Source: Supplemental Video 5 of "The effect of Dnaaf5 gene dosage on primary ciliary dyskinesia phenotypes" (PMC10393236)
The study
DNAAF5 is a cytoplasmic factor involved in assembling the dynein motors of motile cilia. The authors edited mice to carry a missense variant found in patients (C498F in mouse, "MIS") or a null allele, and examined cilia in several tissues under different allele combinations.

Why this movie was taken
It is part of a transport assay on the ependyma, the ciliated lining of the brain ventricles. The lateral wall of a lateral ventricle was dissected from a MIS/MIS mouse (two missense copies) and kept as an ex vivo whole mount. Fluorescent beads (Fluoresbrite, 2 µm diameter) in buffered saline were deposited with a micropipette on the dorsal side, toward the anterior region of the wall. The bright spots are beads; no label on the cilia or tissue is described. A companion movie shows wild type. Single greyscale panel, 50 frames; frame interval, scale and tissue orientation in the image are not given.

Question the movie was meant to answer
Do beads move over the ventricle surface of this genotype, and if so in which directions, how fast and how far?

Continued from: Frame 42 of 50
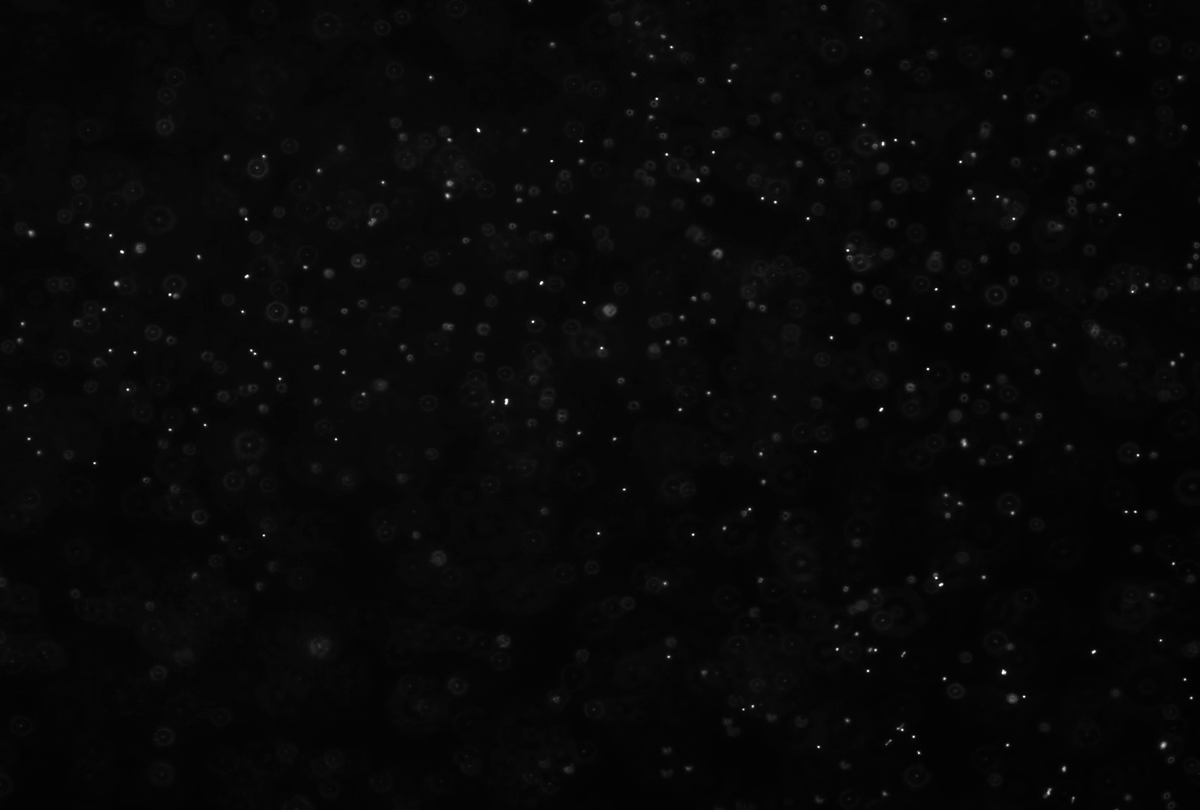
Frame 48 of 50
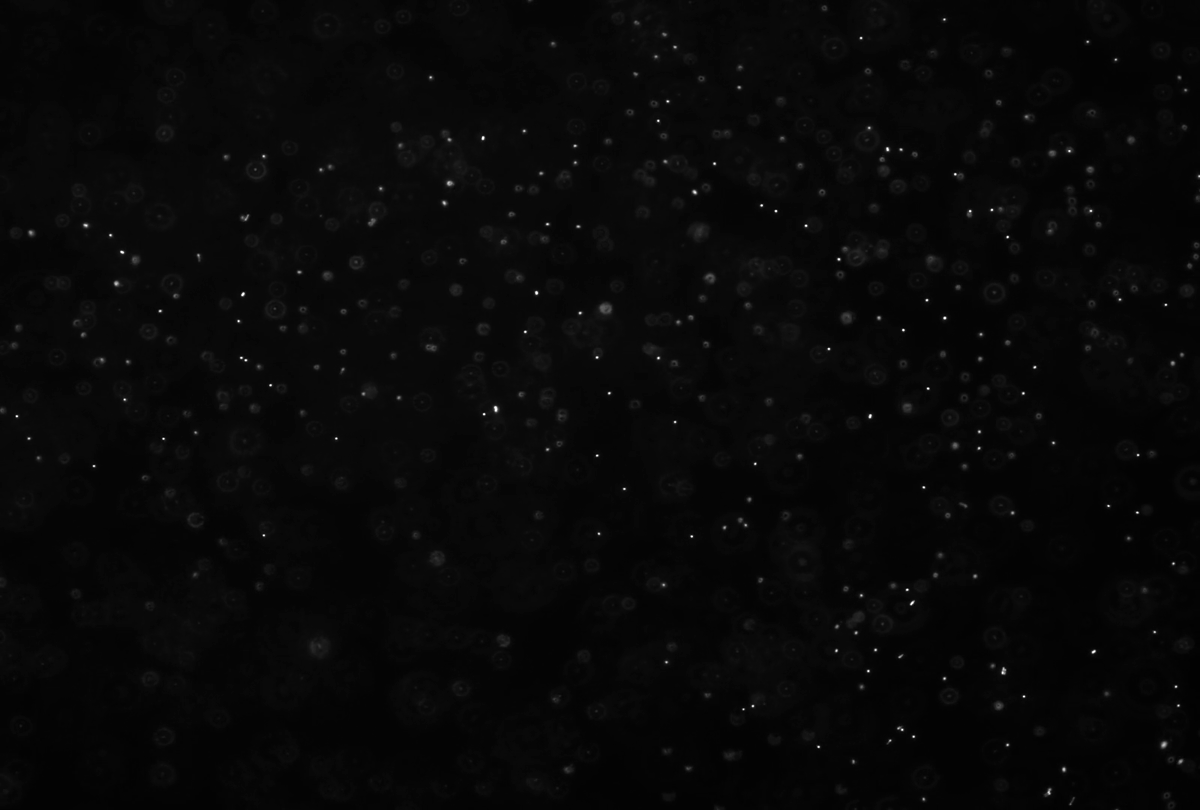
Fluid over this MIS/MIS wall is still sheared and still moving at its earlier pace as the movie nears its end. Most free beads creep obliquely in even steps, while beads at the far edge drift with an opposing component. Two beads that begin almost merged pull apart in opposite directions, one with the main stream and one partly against it; they probably sit in adjacent flow paths or at slightly different depths. The tight pair goes more than twice as far as the stream and widens as it approaches the outlying cluster.

Several sharp beads elsewhere do not move, consistent with adhesion. Within the cluster the anchored streaks still swing along their fixed lines, as they have all along, which makes beating cilia beneath them probable, though the cilia are unseen.

Across the movie, beads move slowly, most of them along one broad oblique course with curved and crossing paths at its margins. Motility at this wall thus seems reduced or patchy at most, not absent. Convection remains an alternative for the bulk drift, and the degree of loss requires the wild-type comparison.

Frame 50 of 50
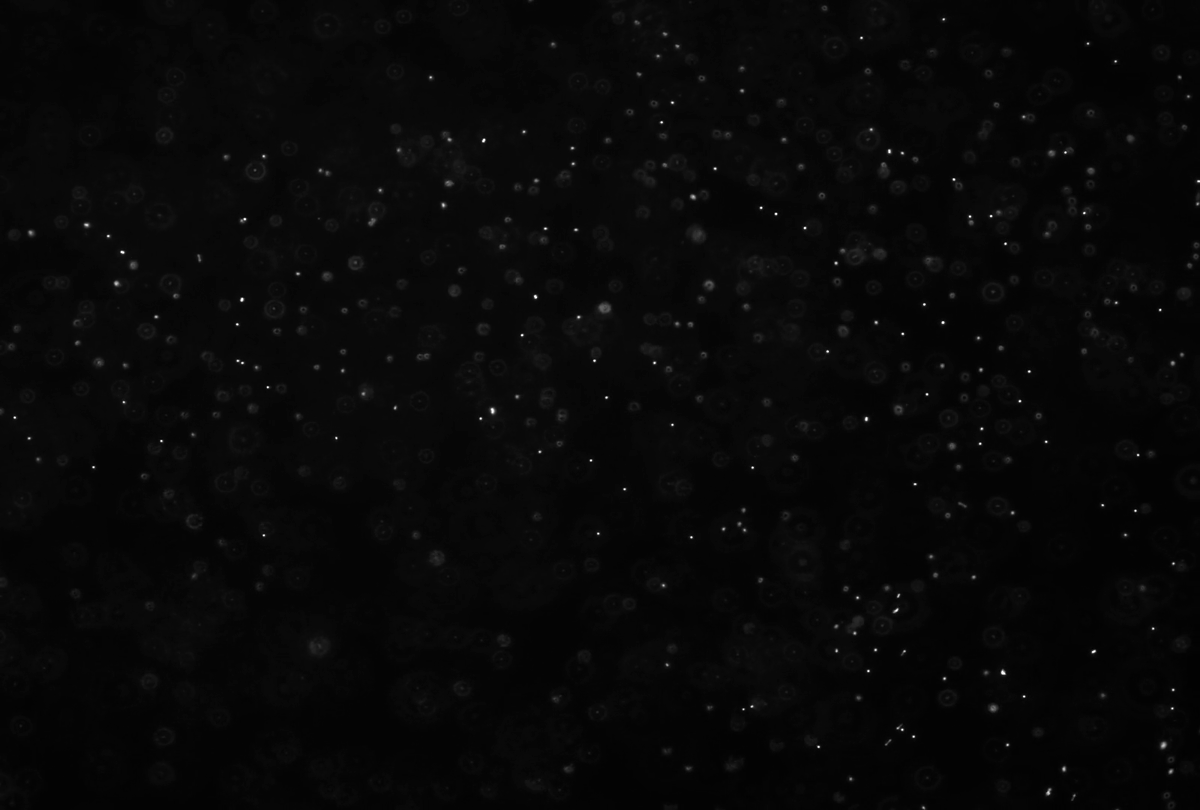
The fluid over this MIS/MIS wall is still moving slowly at the end of the movie. Most free beads creep obliquely, and two neighbouring beads in the stream drift partly against it. Other sharp beads hold position, consistent with adhesion.

The tight pair now speeds up as it nears the outlying cluster, reaching about four times the main stream's pace. Its brighter member draws out into a streak along its path, then shortens, and the other goes from dot to short streak: free bodies smeared by their own fast travel. They differ from the anchored streaks close by, which again change length without leaving their sites. So two kinds of streak coexist, one carried by the flow and one swung in place, probably by beating cilia.

The fluid is faster here than in most of the field, which fits local pumping by active tufts, though a bath current could also be stronger here. Overall the beads share one main course with divergent margins. Some dynein-driven beating therefore probably survives in this genotype; how weak it is needs a calibrated speed and the wild-type comparison.

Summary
Each multiciliated ependymal cell moves fluid with dynein-driven cilia, and planar alignment turns many strokes into directed flow near the wall. DNAAF5 helps preassemble those dyneins, so two missense copies could leave cilia short of motors. The cilia are unlabelled here, and only the beads report on them.

From frame 1 to 50 the fluid over this MIS/MIS wall kept moving slowly. Most free beads crept along one oblique course, while beads at the far edge moved at about half that pace, partly against it, from the first frames to the last. Close neighbours separated (frames 27–48), which indicates shear, but no bead closed a loop. The typical pace stayed level throughout, which argues against a dying pipette current. About a third of in-focus beads kept their sites, so stage drift is not the cause. Several of these attached beads swung back and forth along fixed lines for the whole movie, beside others that were motionless. At least one attached body broke free (frames 26–32).

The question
Beads do move. Most follow one oblique course, with a diverging group at the far edge and some crossing paths. A typical free bead advances about 0.17% of the field's width per frame with little change over time; roughly one in ten goes more than twice as fast, and the fastest, near the outlying cluster, about four times. Beads followed for most of the movie cover some 3–12% of the field's width. In the companion wild-type movie the typical moving bead goes at least twice as far per frame, in fast streams that curve, run in opposite directions and sometimes close into swirls. Transport in MIS/MIS thus looks slower, but not less unified: curved and local flows also occur in normal ventricles (PMC11870595). The comparison assumes equal frame interval and magnification and rests on one field per genotype. Physical speed, anatomical direction, and the shares of ciliary pumping and convection cannot be given.

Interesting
1. Some cilia probably still beat. Attached beads in the outlying cluster, and several elsewhere, oscillate from frame 1 to 50 along fixed lines, regularly and with different apparent rhythms, next to beads that stay still. Vibration, random jostling or steady flow would not do this. Confidence is fairly high for oscillation, moderate to high for cilia as its cause. The true beat rate is hidden by slow sampling; rat ependymal cilia beat near 28 Hz at 30 °C (PMC3555703). High-speed imaging of labelled cilia, repeated after blocking dynein, would test this.

2. Attachment is reversible. A bright body rocks at one site until frame 26, then comes loose and is swept away, leaving the site empty. Elsewhere a bright spot resolves into two from about frame 32, and one part drifts downstream; there a bead arriving from another depth is not excluded. Confidence is high for the first event and moderate for the second. Passivated beads would show whether surface stickiness matters.

3. Flow is quickest beside the cluster of oscillating beads: the tight pair accelerates as it approaches (frames 48–50) and the freed body leaves fast. Active tufts could be pumping locally, leaving slower drift elsewhere, or a bath current could simply be stronger there. The speed difference is fairly certain, its cause is not. Depth-resolved tracking, basal-body polarity staining and a cilia-arrested control would separate them.

